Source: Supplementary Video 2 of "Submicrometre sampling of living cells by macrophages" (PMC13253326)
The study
The authors ask how macrophages obtain protein from neighbouring cells. They co-culture mouse bone-marrow-derived macrophages with target cells carrying a fluorescent tracer and follow the tracer by flow cytometry and live imaging.

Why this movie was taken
It repeats, with a second microscope, observations of macrophage-target cell contacts first made by high-resolution confocal imaging, to rule out a detection artefact and gain faster frame rates. Lattice light-sheet microscopy (isotropic resolution about 220 nm) was used at 37 °C on cells plated on fibronectin-coated coverslips. Green: ZsGreen, a cytosolic fluorescent protein made by the B16-F10 mouse melanoma cell. Red, shown translucent: membrane tdTomato of the macrophage. No drug or antibody treatment is stated. The view is a single panel, a computed 3D surface rendering of deconvolved data, so edges depend on the rendering. The clock is in min:s and runs from 0:00 to 2:22; the paper gives the frame interval as about 8 s in the text but around 4.5 (no unit) in the methods. Scale bar 0.5 µm.

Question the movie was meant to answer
What happens to the tumour cell's green material, over time, where it meets the macrophage?

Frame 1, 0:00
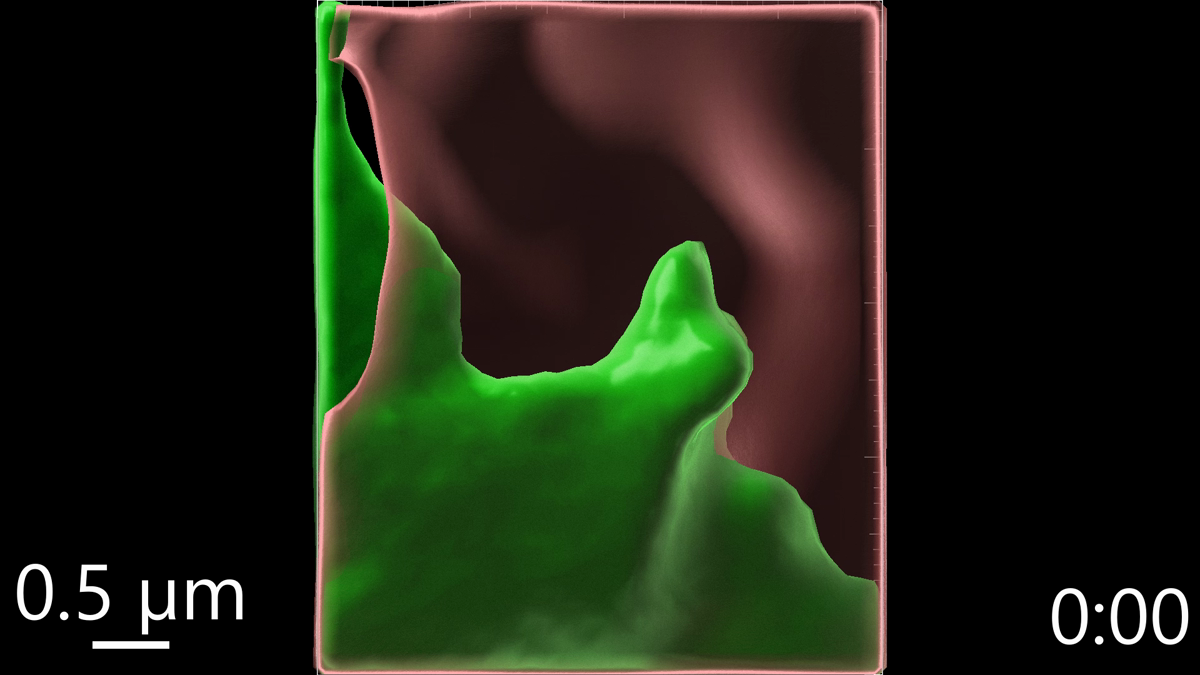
Two living cells meet here: a bone-marrow-derived macrophage, outlined by membrane tdTomato, and a B16-F10 melanoma cell whose cytosol is filled with ZsGreen. Macrophages take in protein by several routes, including phagocytosis of whole cells or debris, endocytosis of secreted material and vesicles, and trogocytosis, in which they nibble pieces from a living neighbour. In other systems, trogocytosis draws on adhesion, actin-driven membrane wrapping and scission. Because ZsGreen is made only by the tumour cell, any of it that ends up separate inside the macrophage must have left that cell, so the movie can test whether cytoplasm is handed over directly at the contact.

At 0:00 the two cells are already closely engaged. The melanoma cytoplasm forms a broad mass lying largely within or beneath the translucent macrophage surface, and from it rises a tapered protrusion, roughly 1 µm tall and about 0.4 µm wide near its tip, with a bulge on one flank. The protrusion is still broadly continuous with the tumour cell, and no detached ZsGreen body is visible, so transfer has not been shown yet. The tumour cell may be pushing it out, or the macrophage may be pulling on it; one frame cannot tell. The tumour membrane is unlabelled, and the surface is thresholded, so a thin bridge could be missed.

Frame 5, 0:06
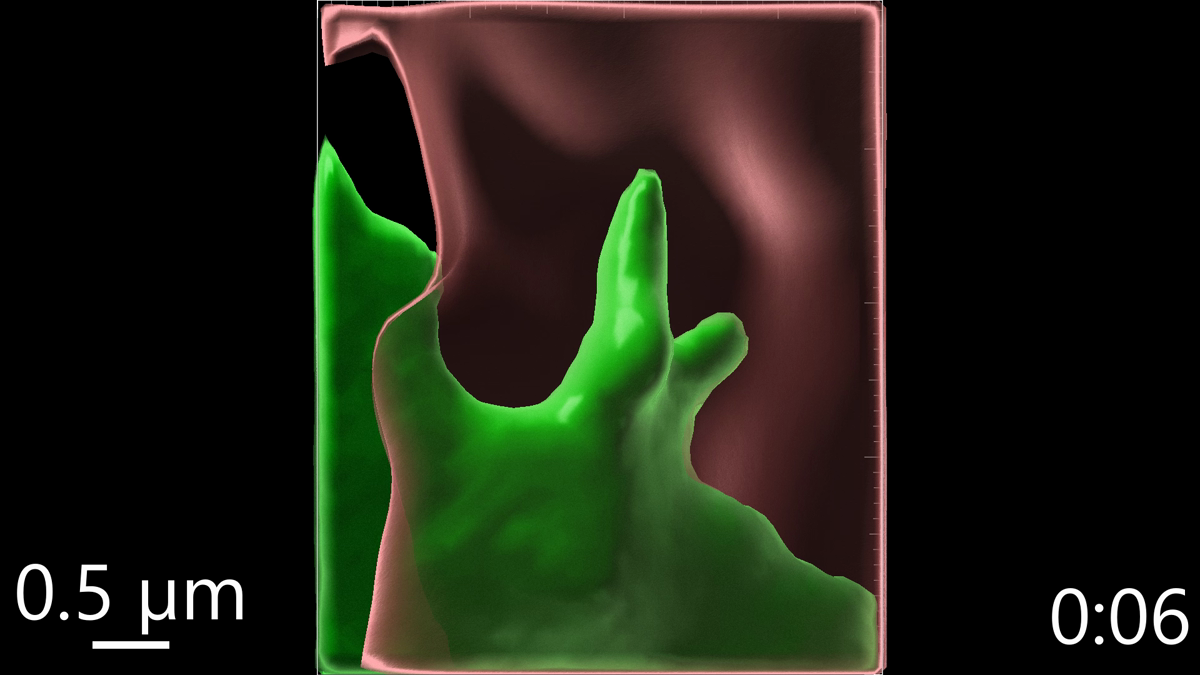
The melanoma cell's cytoplasm is being drawn out or pushed further into the macrophage contact. Its protrusion now reaches about 1.5 µm above the neighbouring dip, up from about 0.9 µm, and is a slender finger about 0.4 µm wide. The flank bulge has become a second, blunt finger about 0.3 µm wide. The tip advanced about 0.5 µm between two recorded shapes some 6 s apart, so the intervening path is unseen.

Such a rate would suit actin-driven protrusion by the tumour cell, but also pulling by a macrophage that has gripped its membrane; actin and force are not shown here. The macrophage is active too: its edge has drawn back along one side of the contact, uncovering more tumour cytoplasm, while a nearby tumour peak has dropped by almost 1 µm. The whole interface is therefore being remodelled, not just one finger. Both fingers remain joined to the tumour cell, so no handover is visible yet.

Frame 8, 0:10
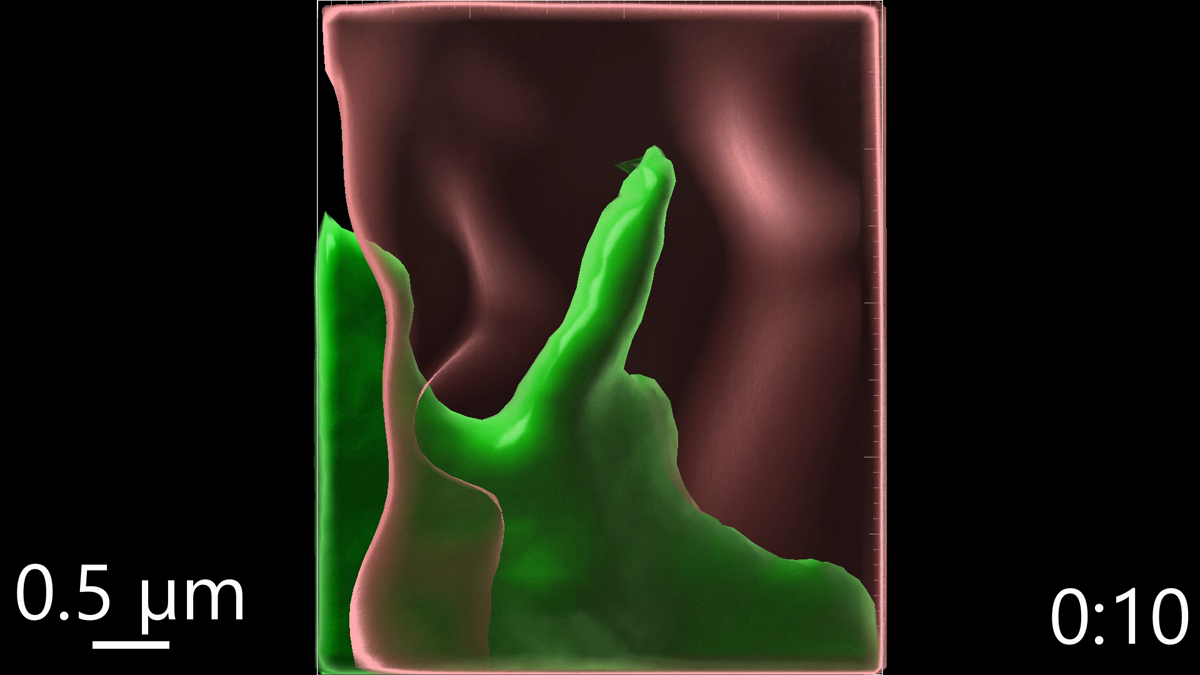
The melanoma cell keeps one finger extended into the macrophage while losing the other, so the protrusions at this contact behave as separate, short-lived structures. The main finger now stands about 1.8 µm above the neighbouring dip, up from about 1.5 µm, but its tip gained only about 0.15 µm; the rest comes from a deepening dip, and its base now slants. It stays about 0.4 µm wide, with no clear neck. The second finger has shrunk to a blunt shoulder, probably by retraction, although a part too thin or dim for the surface threshold could be missed.

The macrophage has reversed its earlier withdrawal, moving its edge roughly 0.5 µm back over the nearby tumour peak, which itself fell by about 0.5 µm. A membrane fold now crosses the flank near the finger's base. This could be the start of wrapping or ordinary ruffling. The small spike at the tip is probably a surface-rendering artefact, and no separate ZsGreen body is visible.

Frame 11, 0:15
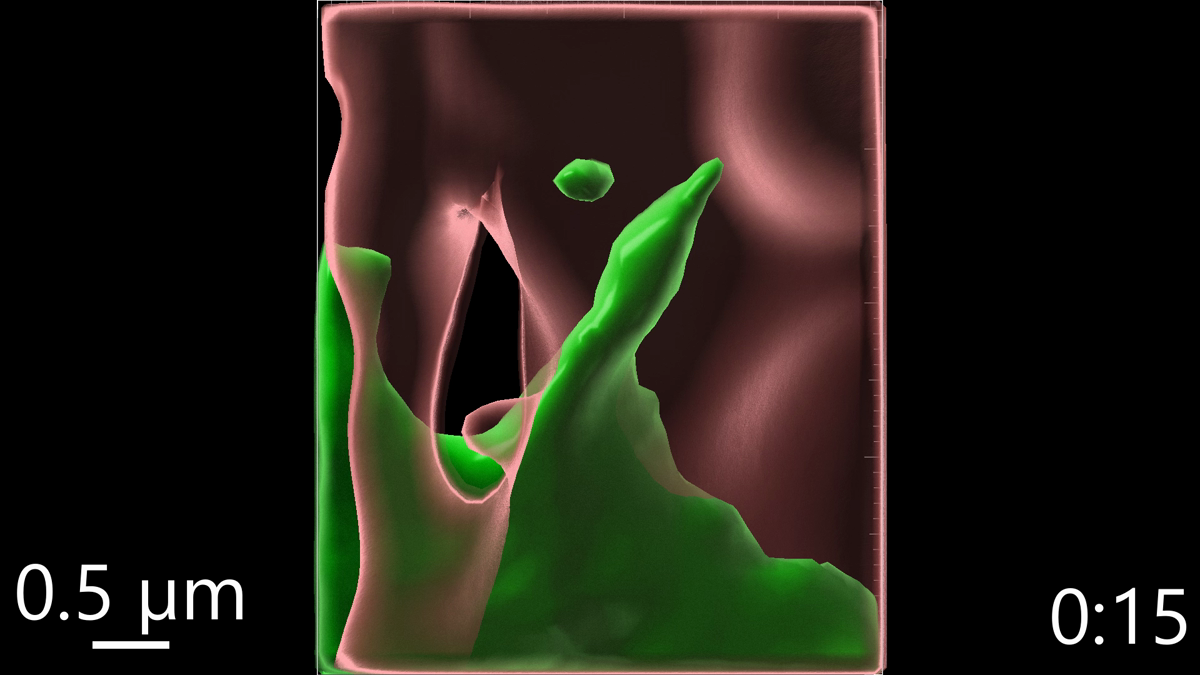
A separate ZsGreen body now lies at the contact, the first sign that tumour cytoplasm may be leaving the melanoma cell. It measures about 0.4 by 0.3 µm and sits roughly 0.25 µm from the finger, close to where the tip spike pointed at 0:10. Pinching-off from the tip is plausible, but the change came in one recorded step of about 5 s, so no neck or scission was caught. A sub-threshold tether, or a fragment from elsewhere, remains possible. The tip spike I called an artefact pointed toward this spot and may have been real, thin material.

The finger survives, leaning about 0.4 µm away with a sharper tip, so the cell lost at most a small piece. The macrophage meanwhile reorganised its surface: a slit about 1.8 µm tall opened beside the finger, with a curled fold at its base, while its edge covered more of the nearby tumour peak. Through the slit there is a clear view past both cells, so macrophage membrane is missing there or below threshold. This is rapid remodelling, with membrane parting beside the finger, and not yet evidence of wrapping. Enclosure of the body within the macrophage is not shown.

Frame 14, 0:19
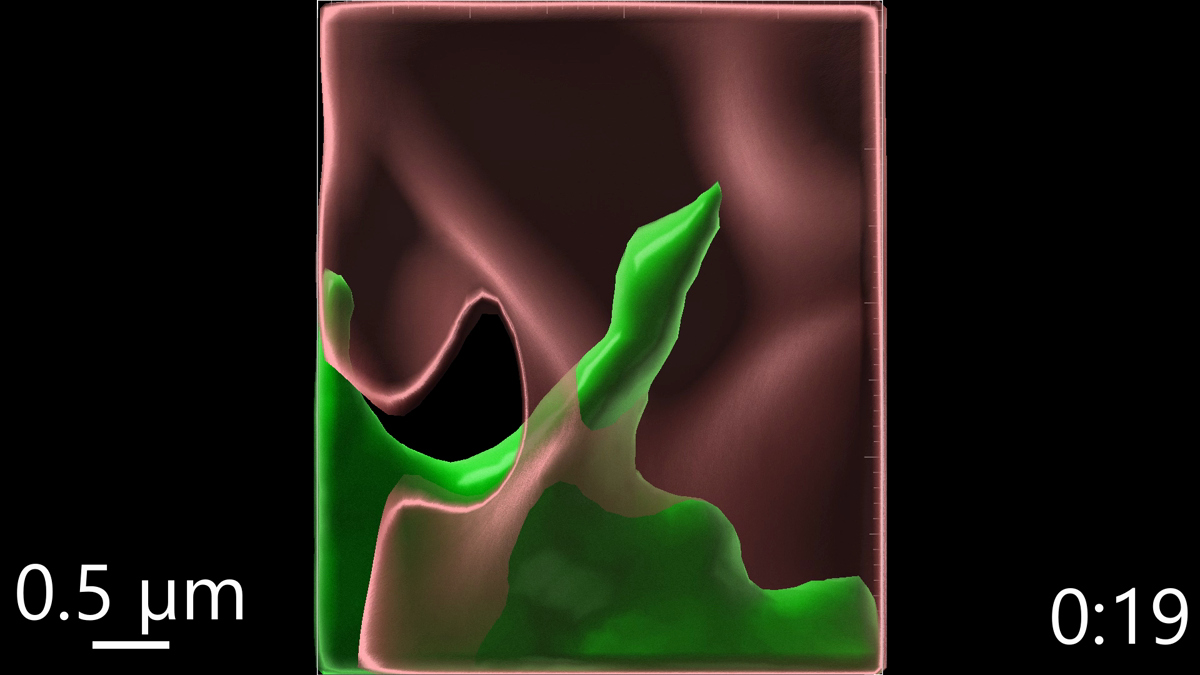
The macrophage is closing in on the base of the melanoma finger, but the separate ZsGreen body from 0:15 is no longer visible, so a completed handover remains unproven. The body vanished in one recorded step. It may have rejoined the finger, whose head now has a blunt bulge on the side facing it, moved out of the rendered volume, or fallen below threshold. Quenching or digestion inside the macrophage seems unlikely so soon. This weakens my reading of it as the first sign of transfer.

Macrophage membrane now crosses the front of the finger's lower part, and the finger's right flank has drawn in, giving it a slimmer stalk. That would suit a phagocytic cup or trogocytic collar starting to grip, although only the near side is seen. Elsewhere the macrophage lets go: the strip bordering the slit has parted, the curled fold is gone, and tumour cytoplasm is uncovered. The finger itself stays attached, its tip just 0.15 µm lower.

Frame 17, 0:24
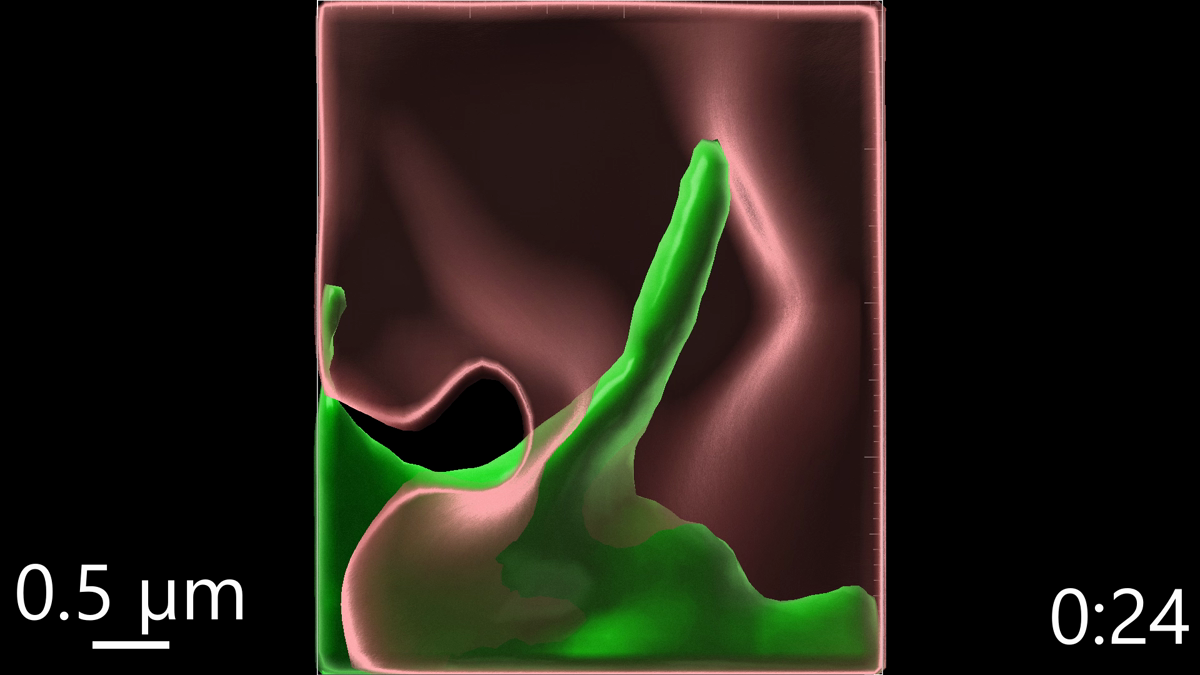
The melanoma finger is being stretched into a straighter, thinner rod, still continuous with its cell. Its tip rose about 0.3 µm in one recorded step of about 5 s, while the head narrowed from roughly 0.5 to 0.35 µm and lost its blunt bulge. Cytoplasm has probably redistributed along the finger, as expected if it were pulled from the tip, though the tumour cell's own actin could also extend it. The macrophage offers a possible anchor: its membrane has sharpened into a crease that meets the tip in this view, but contact in depth and force are not shown.

At the base, the membrane that crossed the finger's front has opened, exposing the stalk down to the tumour body. This weakens my idea that a collar was starting to grip. Next to it, the macrophage lowered its edge by about 0.4 µm, narrowing the gap, and spread a rounded lobe over more tumour cytoplasm. No separate ZsGreen body has reappeared, so handover remains unshown.

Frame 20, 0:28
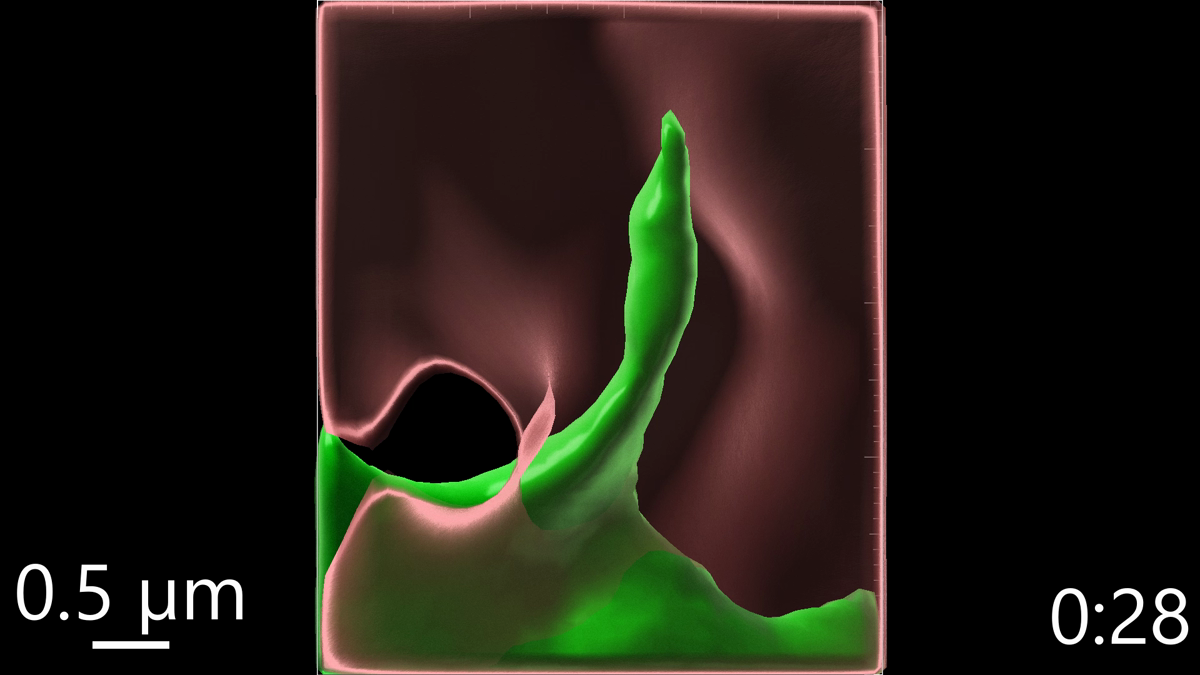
The melanoma finger is still lengthening, but it now bends and takes on an uneven thickness instead of staying a straight rod. In one recorded step of about 5 s, its tip rose about 0.2 µm and swung about 0.3 µm sideways. Its middle swelled slightly, from roughly 0.4 to 0.45 µm, while the stalk just below thinned from about 0.35 to 0.3 µm and the tip drew out to about 0.15 µm. Cytoplasm has probably shifted within the finger, gathering between two thinning regions. Either could precede pinching-off, but the tip is finer than the resolution and nothing has separated.

The macrophage crease has softened and no longer meets the tip, which weakens my idea that it anchored a pull there. It moved about 0.2 µm in the same direction as the finger, so the two surfaces may still be mechanically coupled. At the base, macrophage membrane again covers the stalk's front, and a pointed fold stands beside it, suggesting repeated probing rather than steady closure. Nearby, the small tumour peak dropped by about 1 µm, and has now fallen more than 2 µm since 0:00. The finger therefore stands out partly because the tumour surface around it has receded, as around a retraction fibre, and not only because its tip advanced.

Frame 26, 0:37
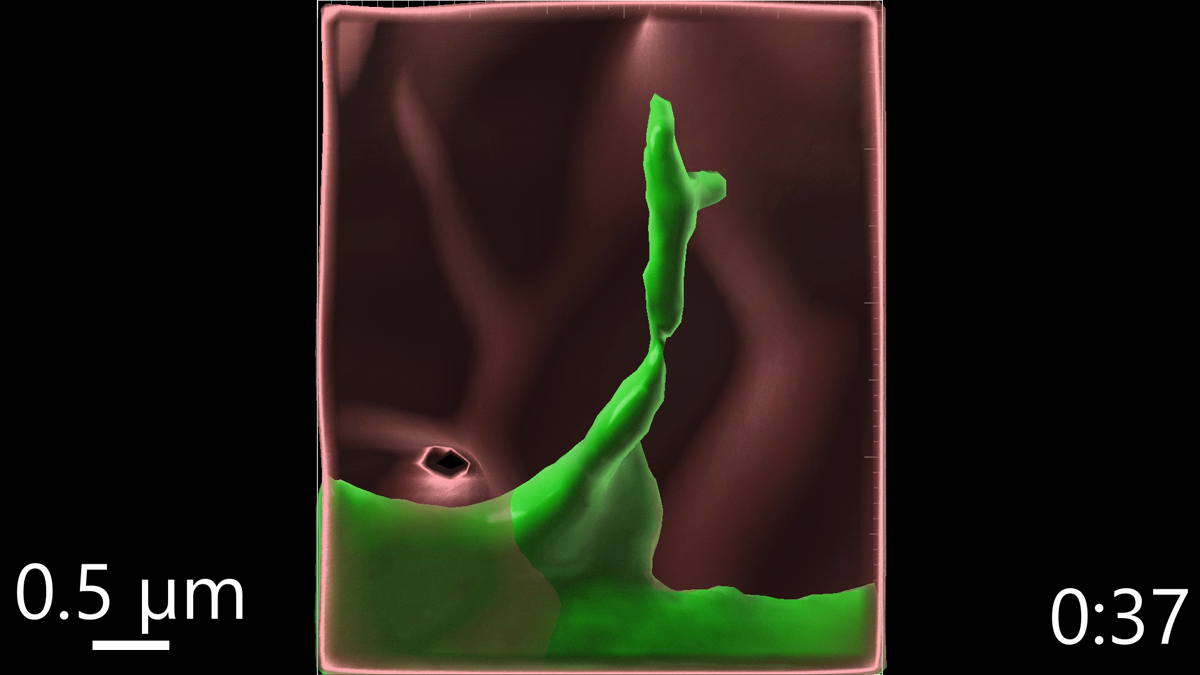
The melanoma finger is now constricting along its length, the clearest sign so far that a piece of cytoplasm may be cut off. A waist formed in the first recorded step, narrowing from roughly 0.27 to 0.15 µm, and tightened further in the second. It leaves a distal segment about 1.6 µm long joined by a thread finer than the resolution. I had pointed to the tapering tip as a possible scission site; the neck formed well below it. The tip first dropped about 0.25 µm, then rose about 0.35 µm as the distal segment thinned and sprouted a short side branch, suggesting stretching and redistribution of cytoplasm.

Macrophage membrane meanwhile closed the opening beside the finger's base from about 1 to 0.3 µm, and the pointed fold disappeared, probably as advancing edges fused or met. Yet no macrophage collar is visible at the neck itself, so squeezing, pulling and spontaneous thinning of a stretched tube all remain possible. Severance and uptake are not yet shown.

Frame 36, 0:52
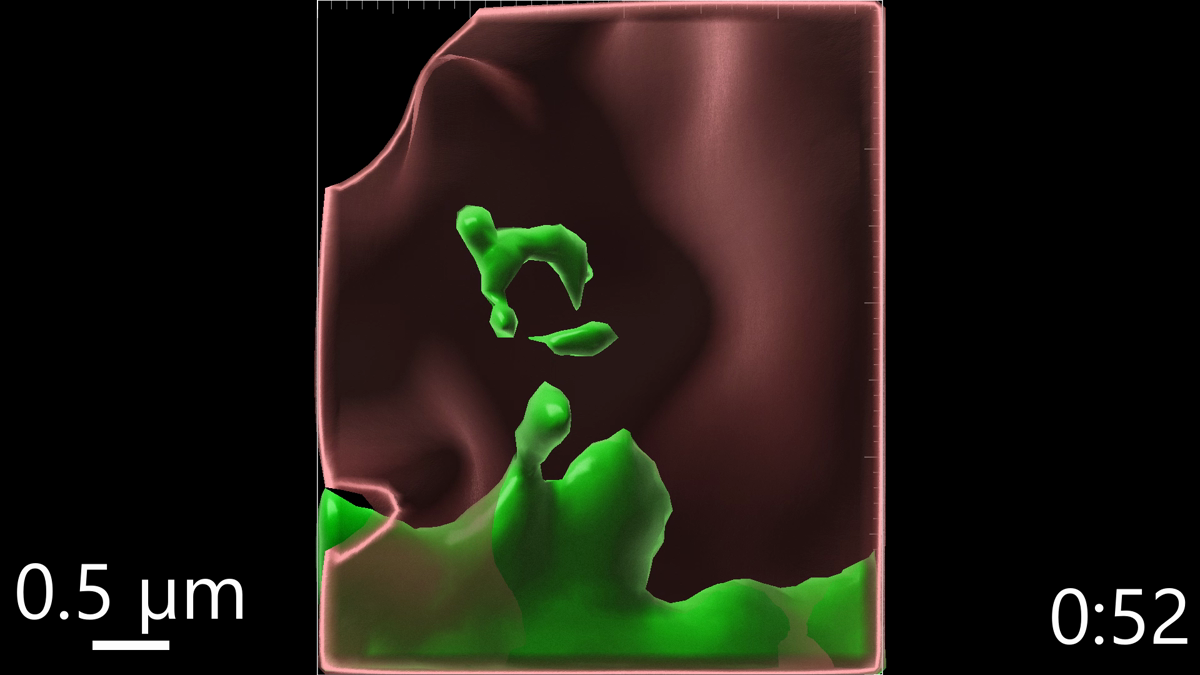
The melanoma finger has broken at or near its neck, leaving a ZsGreen body apart from its cell. Scission fell within one recorded step, and by 0:42 a piece about 1.2 µm long stood roughly 0.8 µm above a blunt, knobbed stump. The piece's lower end sat about 0.5 µm beyond the former neck and the stump about 0.3 µm behind it, which suggests recoil of a stretched tube, though a sub-threshold tether remains possible. Unlike the body at 0:15, this one was still separate in the next recorded shape, shortened to about 0.9 µm and smoother.

By 0:52 an open loop about 1 µm across and a separate sliver occupy a site about 1 µm sideways. The rod may have curled and fragmented, perhaps around a macrophage compartment, but the roughly doubled area of visible ZsGreen suggests additional pieces arrived or crossed threshold. The stump's knob has become a stalked bud, so the tumour cell may be feeding more material out.

The macrophage sealed the small basal opening, then uncovered a little tumour cytoplasm elsewhere, and its far margin steadily drew back. The pieces are seen through one macrophage surface, with another apparently behind them, so they lie within the volume drawn as macrophage. Much of the tumour mass does too, so this is weak evidence of uptake. No collar was seen at the break: detachment is supported, enclosure is not.

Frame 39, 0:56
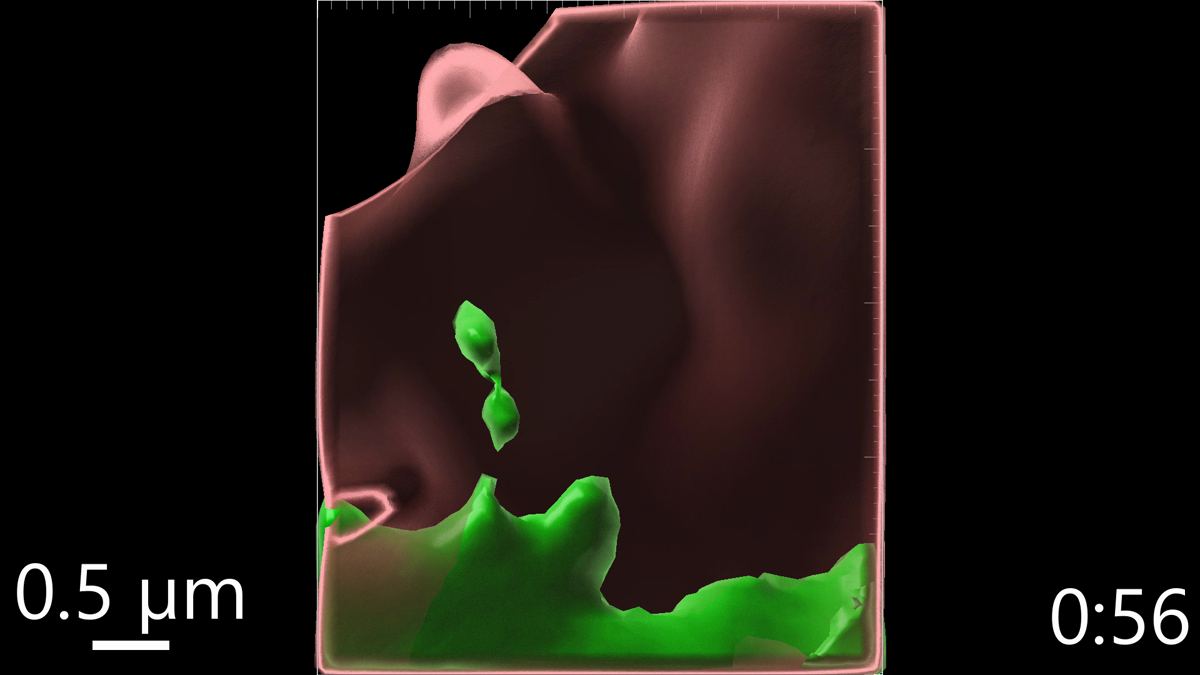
The melanoma cell appears to shed more cytoplasm while its remaining protrusions pull back. In one recorded step of about 4–5 s, its stalked bud gave way to a short pointed spike, about 0.6 µm lower, and the broad lobe beside it sank by about 0.3 µm. Just under 0.2 µm above the spike hangs a separate ZsGreen string about 1 µm long: two beads joined by a thread finer than the resolution. The lower bead matches the bud in height and roughly in size, so it may have pinched off, leaving the spike as its recoiling stalk. The upper bead could be a remnant of the loop's nearer arm. Beading can arise in thin membrane tubes under tension, but in vitro, stretching alone did not cut bare tubes; a bound protein scaffold that resists lipid flow let elongation break them (PMC5576516). A visible collar is thus not required, yet some unseen machinery may be.

The rest of the loop and the sliver are gone, which weakens my idea of cytoplasm curled around a macrophage compartment. They may have dispersed below threshold, moved away or rejoined the string. The macrophage raised a rounded fold at its far edge, but no wrapping is visible at the beads, so uptake remains unproven.

